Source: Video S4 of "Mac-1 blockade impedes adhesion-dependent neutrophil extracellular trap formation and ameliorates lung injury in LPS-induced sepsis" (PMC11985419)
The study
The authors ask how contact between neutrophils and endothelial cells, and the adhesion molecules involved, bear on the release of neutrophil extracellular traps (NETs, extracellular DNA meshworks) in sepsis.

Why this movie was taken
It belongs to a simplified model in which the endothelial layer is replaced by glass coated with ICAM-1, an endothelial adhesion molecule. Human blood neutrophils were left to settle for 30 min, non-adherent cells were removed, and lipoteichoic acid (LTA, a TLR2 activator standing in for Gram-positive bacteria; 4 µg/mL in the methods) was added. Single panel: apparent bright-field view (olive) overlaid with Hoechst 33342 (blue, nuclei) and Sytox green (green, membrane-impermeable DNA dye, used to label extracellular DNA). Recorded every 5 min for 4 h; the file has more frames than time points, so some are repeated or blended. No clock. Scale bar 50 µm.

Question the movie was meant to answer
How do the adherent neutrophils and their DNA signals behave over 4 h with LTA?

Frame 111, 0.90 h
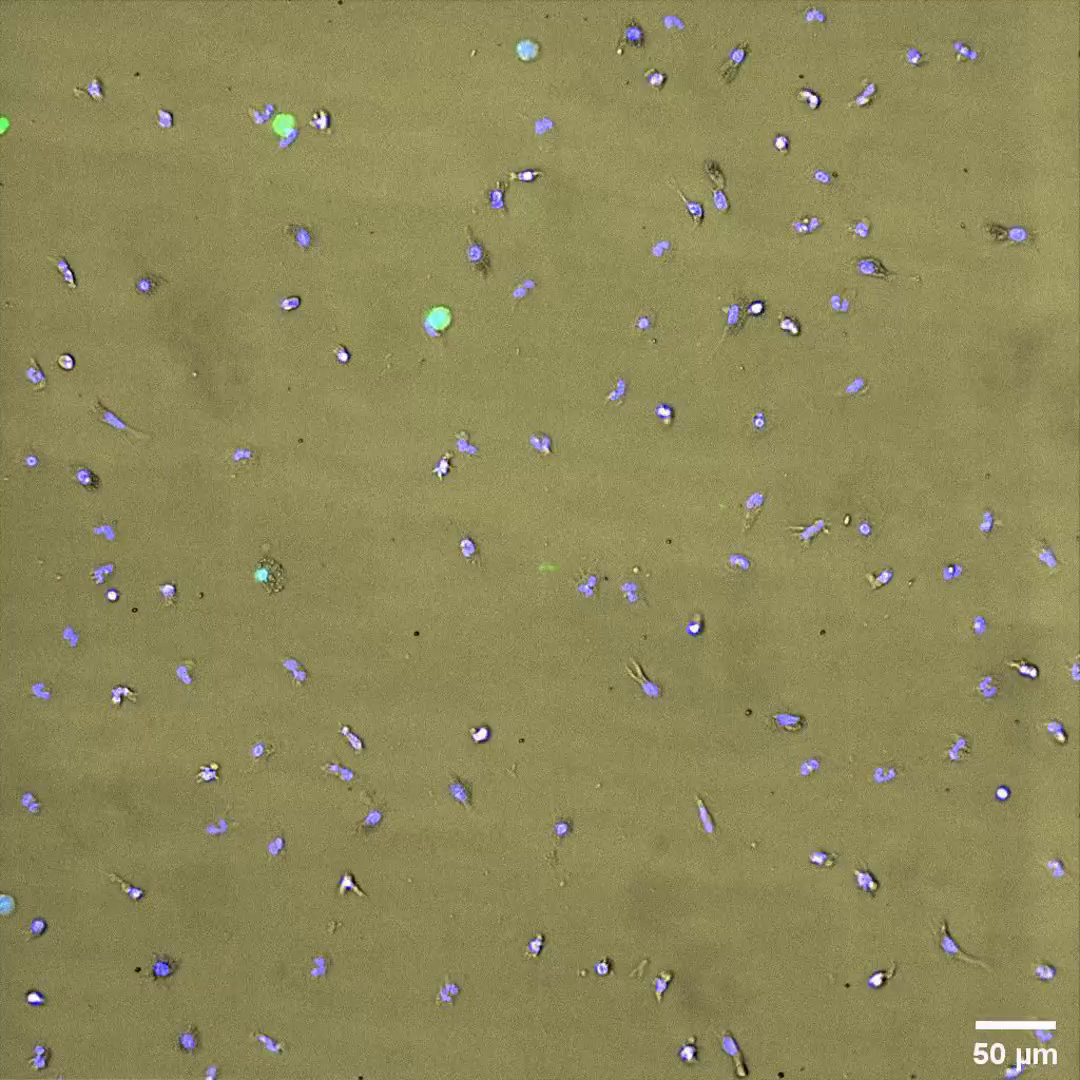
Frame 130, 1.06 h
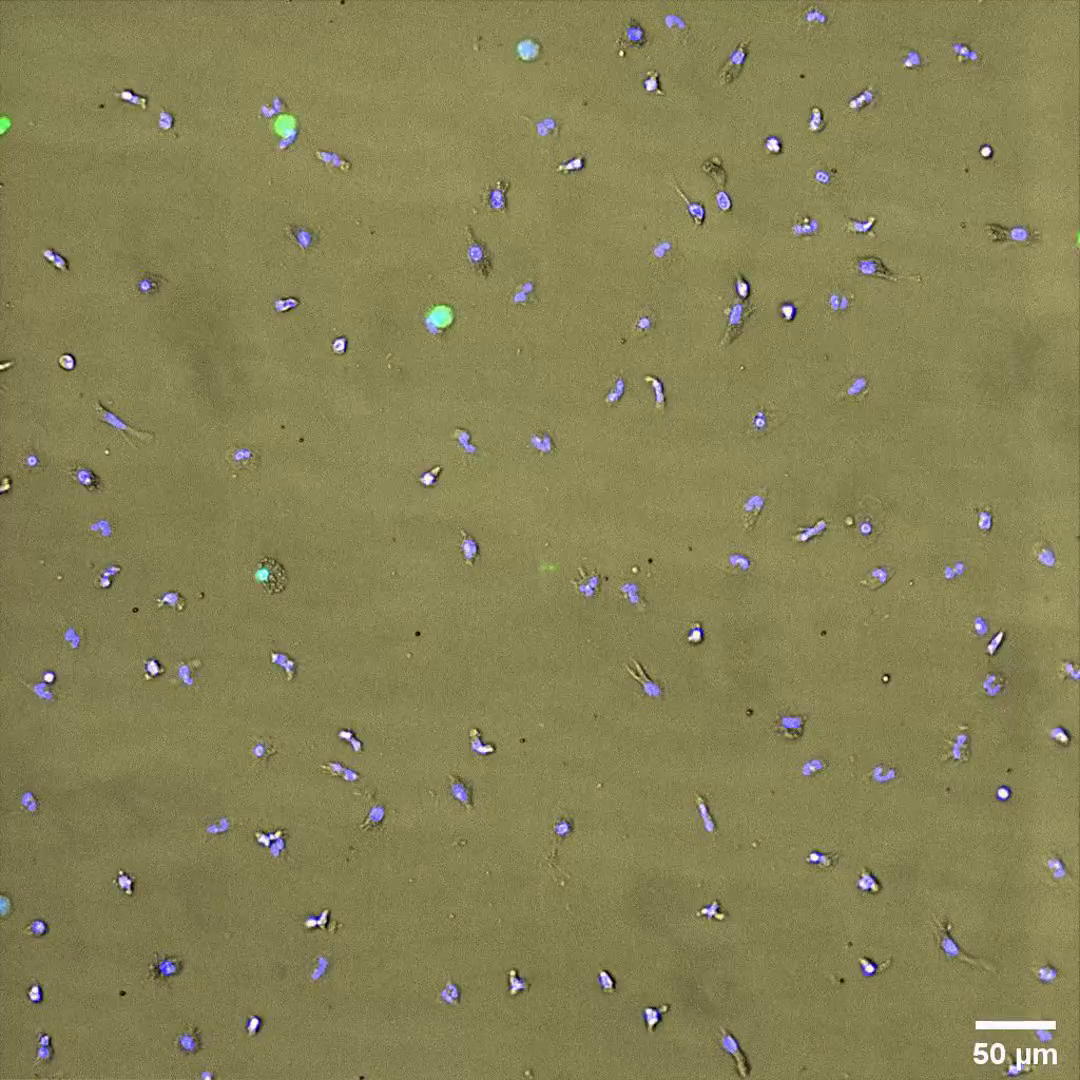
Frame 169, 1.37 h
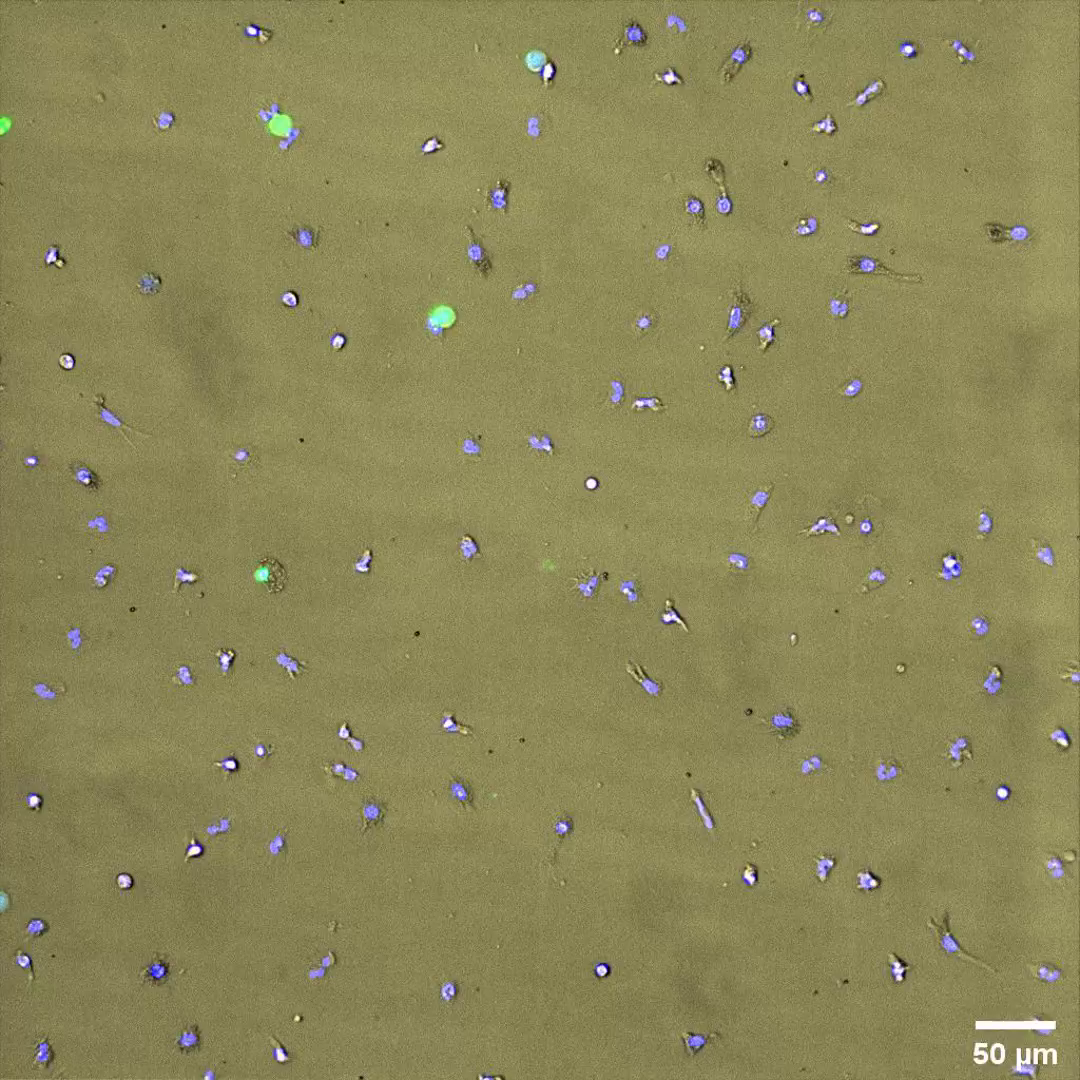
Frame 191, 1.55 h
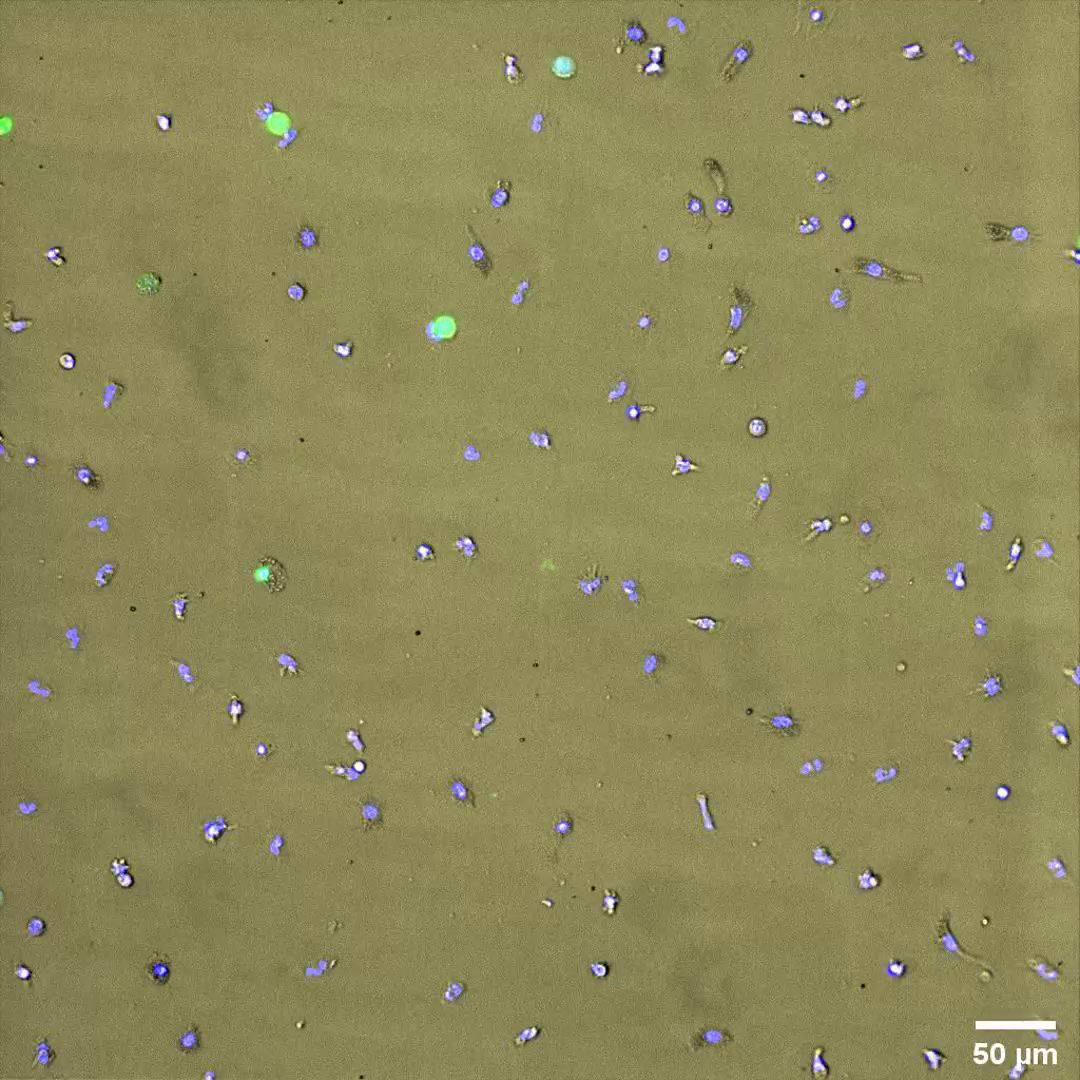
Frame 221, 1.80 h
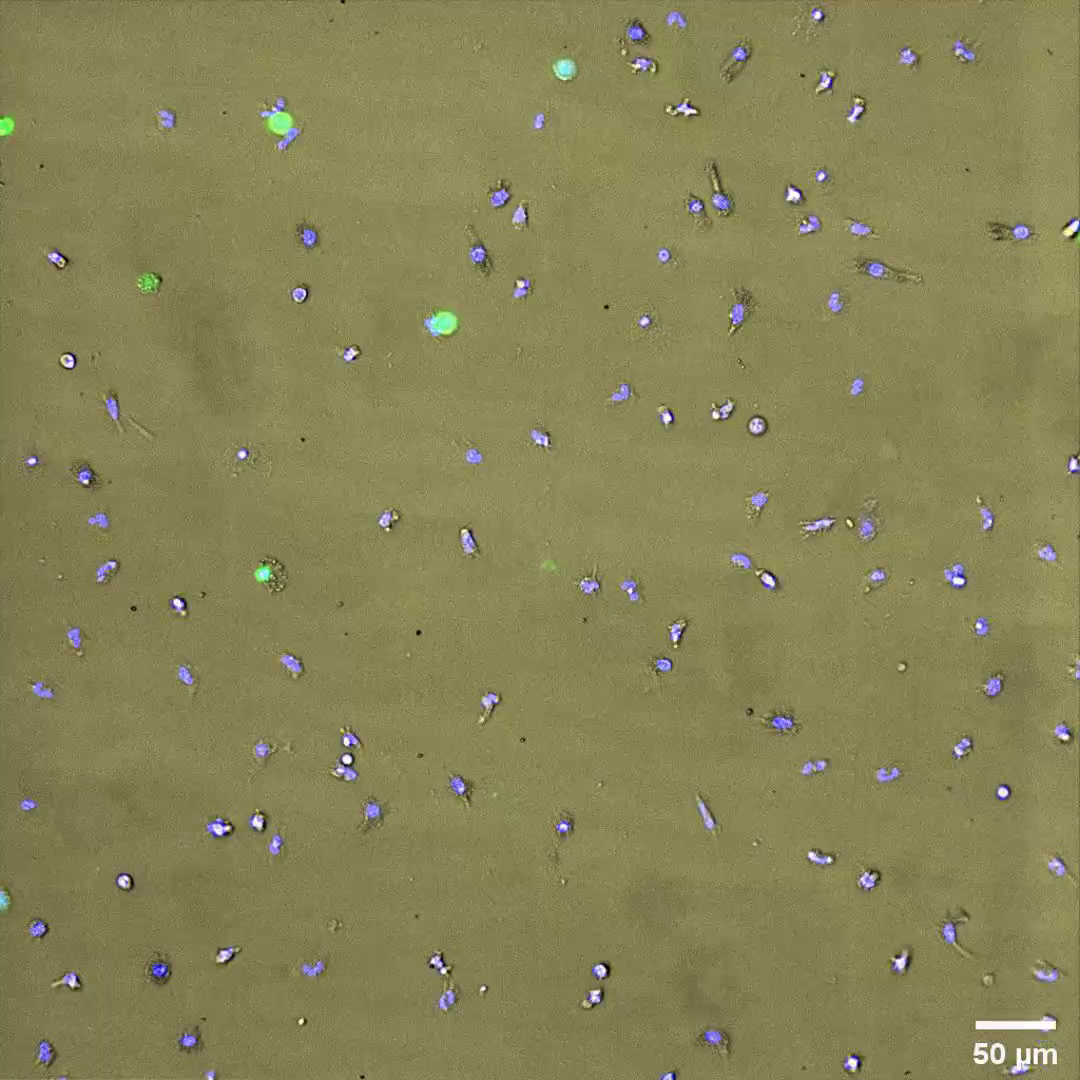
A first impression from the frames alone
Nuclei appear to become small and round long before they broaden and admit Sytox. In the four converting cells that can be followed here, the nucleus is small, compact and round before it broadens. One upper-right nucleus is elongated or lobed early, small by about 1.0 h and broad only at 2.4 h. Its partner is large and elongated until about 1.06 h, small by 1.37 h and broad at 2.4 h. The speckled cell's nucleus is small from about 0.7-0.9 h until 1.7 h. The tailed cell's is small at about 2.1-2.5 h, then broad by 3.3 h. Loss of lobes is a known NET step, but a rounded, compacted stage lasting up to an hour or more is not explained by the notes and could be a commitment stage (inference). The refractile cell body overlies the nucleus and could make it look smaller.

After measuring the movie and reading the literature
Neutrophil nuclei round and shrink before DNA release
In one movie of immune cells exposed to a bacterial cell-wall molecule, 8 of 9 nuclei that could be followed drew in to a small round shape for about 25-95 minutes before they swelled and let a DNA dye in, yet 15 of the 23 cells that took this shape had not let the dye in by the end.

What cannot be settled comes first: there is no death marker, raw Hoechst stack or inhibitor movie, and one movie per condition. Cause and commitment are untested.

Neutrophil nuclei are lobed. During NET release chromatin swells, membranes fail and Sytox enters. Does a small round nucleus come first in this LTA movie?

In most cells that could be followed, it does. The movie has 49 real time points. Nine NET-forming cells hardly moved and were tracked from the first frame to Sytox entry. In eight, the lobes merge, the outline becomes nearly circular and the footprint falls, stays small for 25-95 min, then grows abruptly, by 1.3- to 2.5-fold; Sytox follows 20-55 min later. The strips show it. The ninth neither rounded down nor swelled. The first reader's timing is off for one of the four named cells.

Fading does not explain it: matched non-converters stayed at 93-97% of starting area, and the result holds at three thresholds. But the shrinkage is not unique to converters: 22% of non-converters shrank as much as the tailed cell.

PMA contrasts: nuclei swell from 89% of starting area against 76% with LTA, and 1 of 35 PMA converters held the compact state for 30 min. LPS is mixed, 2 of 6. Donor, session or cell flattening could underlie the difference.

Does the state foretell release? Of 23 static LTA cells that entered it, 8 became Sytox-positive, against 1 of 52 that did not. At 2 h, 5 of 9 compact cells later converted against 4 of 66 others (p = 0.0008); at 2.5 h, 7 of 14 against 2 of 61; at 1 h there was no association. So it marks higher risk in this movie from the second hour. It is not shown to commit: 15 of 23 had not converted by 4 h, some cut off by the end, but one after 200 min. Small round nuclei without conversion are also common when Mac-1 is blocked in the LPS movie.

Condensation is not shown: Hoechst does not brighten and its total falls by a third. A nucleus rounding up in depth, partly masked by a refractile spot, fits as well; an apoptosis-like course is not excluded.

The source paper's Figures 2, 3 and 5 and its supplement give end-point NET and CitH3 measures, no nuclear sequence. The nearest opened time course has nuclei lobed and constant in area until swelling. Nuclear rounding is known, and one key paper could not be opened. What remains new is the waiting small-footprint stage with LTA and its near absence with PMA. Hoechst z-stacks with annexin V and a PAD4 inhibitor would test it.

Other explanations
1. Refractile body masking the nucleus. For: bright spot on compact nuclei, ring in unmixed Hoechst, integrated signal lost. Against: the filled outline shrinks at three thresholds, clipped fraction unchanged (0.13 -> 0.14), lobes visibly merge. About 10% as the whole cause.
2. Apoptosis-like course or mixed death with later leakage. For: immobile, small, round nuclei. Against: no break-up into bodies seen; abrupt rise in area before Sytox. Untested without a marker; about 20%.
3. Whole-cell rounding passively rounds the nucleus. For: small round nuclei in 14 of 34 static non-converters of Video 6, mostly rounded cells. Against: tracks 46 and 55 keep a spread or tailed footprint. About 30% as a contributor.
4. Bleaching or drift. Against: matched non-converters stay at 0.93-0.97. About 3%.
5. Donor, session, flattening or focus difference behind LTA against PMA. Not testable with one movie each; cannot be excluded.

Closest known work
Nearest opened: PMC6138659 (Neubert 2018, passages). Same: per-cell abrupt chromatin swelling before rupture, with PMA, LPS and ionophore. Differs: its first phase keeps a lobed nucleus and constant chromatin area. Our PMA movie roughly fits this (0.89 of start); LTA does not. Left as new: a small round stage lasting 25-95 min in 8 of 9 LTA cells.
PMC6858304 (opened): lobed-to-spherical change treated as decondensation; no small round precursor in the passages read.
PMC13012954 (opened): a 'spread stage' with a 'compact nucleus' before disintegration; closest wording, but no same-cell shrinkage in the passages read.
PMC5423591 (opened): inducer-dependent courses; no compact stage in the passages read.
PMC10282603 (opened) and PMC6079026 (abstract only): mixed apoptosis and NETosis, a rival.
PMC7132277 (Thiam 2020): not available. From memory it describes nuclear rounding and is the likeliest prior report.

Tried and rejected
Upper-right crops in a check used wrong coordinates and were discarded. A check stopped on a script error; a check replaces it. The automatic swelling count in non-converters (9 of 67) also can fire on cell contacts and was not used. The earlier count of 8 of 24 against 2 of 56 included a cell Sytox-positive by frame 3 of 49 and late-appearing tracks; a check replaces it with 8 of 23 against 1 of 52. Compact counts in other movies use each movie's own median area, so cross-movie counts are approximate. Condensation was tested by Hoechst intensity and not supported. PMA lacks Hoechst around 1 h.

